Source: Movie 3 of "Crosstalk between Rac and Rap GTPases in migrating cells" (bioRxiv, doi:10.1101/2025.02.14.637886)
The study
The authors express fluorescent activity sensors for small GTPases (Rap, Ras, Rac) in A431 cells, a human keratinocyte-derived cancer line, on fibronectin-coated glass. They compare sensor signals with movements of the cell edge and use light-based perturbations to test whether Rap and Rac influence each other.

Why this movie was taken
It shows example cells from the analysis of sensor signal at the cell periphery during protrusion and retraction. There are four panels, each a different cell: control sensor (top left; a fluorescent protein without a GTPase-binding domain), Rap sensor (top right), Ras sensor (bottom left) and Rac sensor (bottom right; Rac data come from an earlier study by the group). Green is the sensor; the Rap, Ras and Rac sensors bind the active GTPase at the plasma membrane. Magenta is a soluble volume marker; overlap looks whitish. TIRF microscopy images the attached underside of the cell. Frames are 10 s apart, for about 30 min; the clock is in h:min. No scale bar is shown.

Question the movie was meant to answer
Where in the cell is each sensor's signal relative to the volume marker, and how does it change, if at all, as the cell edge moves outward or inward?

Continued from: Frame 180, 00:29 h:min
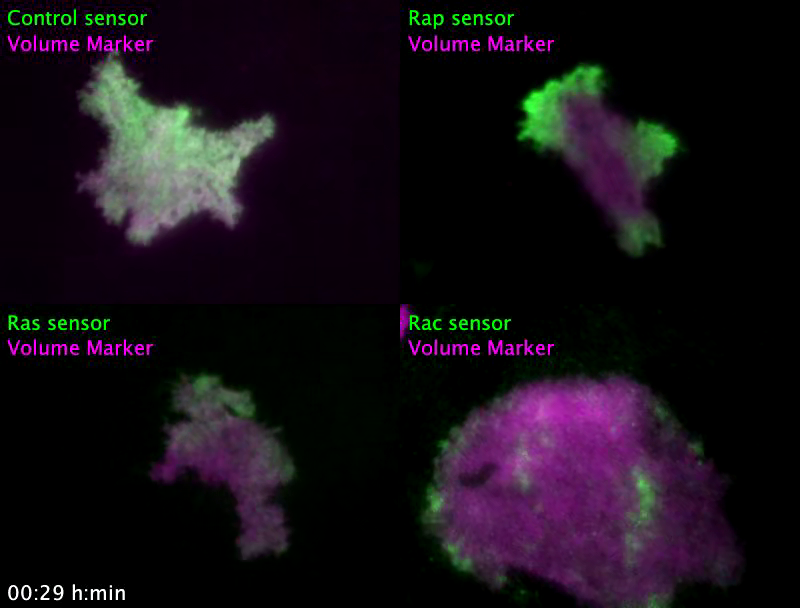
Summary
A431 cells crawl by spreading thin sheets and pulling other edges in. Rac is known to drive branched actin and Rap integrin adhesion; this movie shows their activity, not actin or adhesions. In the Rac cell, active Rac gathered from patches into a crescent on an advancing lobe (00:01–00:04), then thinned to its shoulder (00:11), which kept edging outward until about 00:14. The lobe became a stub that was absorbed by about 00:24. Rac also flared repeatedly beneath the body, with rings (00:07–00:09), return to an old site after about eight minutes (00:11), a jump to a new one (00:14) and spreading bands (00:24–00:27). This suggests positive feedback with delayed inhibition. Active Rap began around most of the Rap cell's margin, gathered in an end cap by 00:14, then shifted to two outward-growing side lobes (00:18–00:24). The Ras cell extended a Ras-poor blunt lobe (00:07–00:09), later Ras-enriched branched projections (00:24) and at the same time a Ras-poor arm (00:24–00:29). The control cell reshaped continually without a distinct rim.

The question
Largely answered for these four cells. The control sensor matches the volume marker through advance and withdrawal, apart from a standing 1.2 to 1.3-fold tilt toward upper regions present from the start. Tracking the edges from 00:04 to 00:26, Rac at the rim is about 2.9 times the cell average where the edge advances and 1.4 times where it withdraws. Its correlation with edge speed is 0.4 and peaks within half a minute of the movement, matching earlier work on A431 cells (PMC10724141). Rap differs as strongly, 2.4 against 0.8 times, but its correlation keeps rising for two to three minutes after protrusion (from 0.26 to 0.36), so Rap outlasts the movement. It can also linger on retracting tips (00:04, 00:11). Ras relates inconsistently: its protrusions are Ras-poor in the first half and Ras-rich in the second. The control stays within about 10% of its average. Rac also appears away from edges. With one cell per sensor, population averages and causation remain open, and the Rac and Ras sensors dim overall, probably by bleaching, so only comparisons within a frame are safe.

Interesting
1. Rac ignites beneath the body, hollows into rings and re-ignites elsewhere or at old sites (00:04–00:29). This could be an excitable circuit with a refractory phase, like the cortical waves described in other cells (PMC6413885). The volume marker stays steady as the ring hollows (00:07), which argues against membrane lift-off. I am confident of the pattern, moderately of the mechanism. Optogenetic Rac pulses at varied intervals could test refractoriness.

2. Rap persists for a while on retracting tips and knobs (00:04, 00:11) and after protrusion generally. Lingering adhesions might retain Rap activity, or Rap might switch off slowly. I am confident of the persistence, unsure of the cause. Imaging Rap with paxillin or talin, then blocking integrins, would separate these.

3. The front lobe keeps advancing at its shoulder while its rim Rac falls to less than half (00:04–00:14), barely withdraws once Rac-poor (00:18), and is not saved by Rac at its base (00:21–00:24). Adhesion may hold membrane after Rac-driven pushing ends. I am moderately sure of the uncoupling, though it is one lobe. Local Rac inhibition with adhesion imaging and Rho or myosin inhibition could test this.

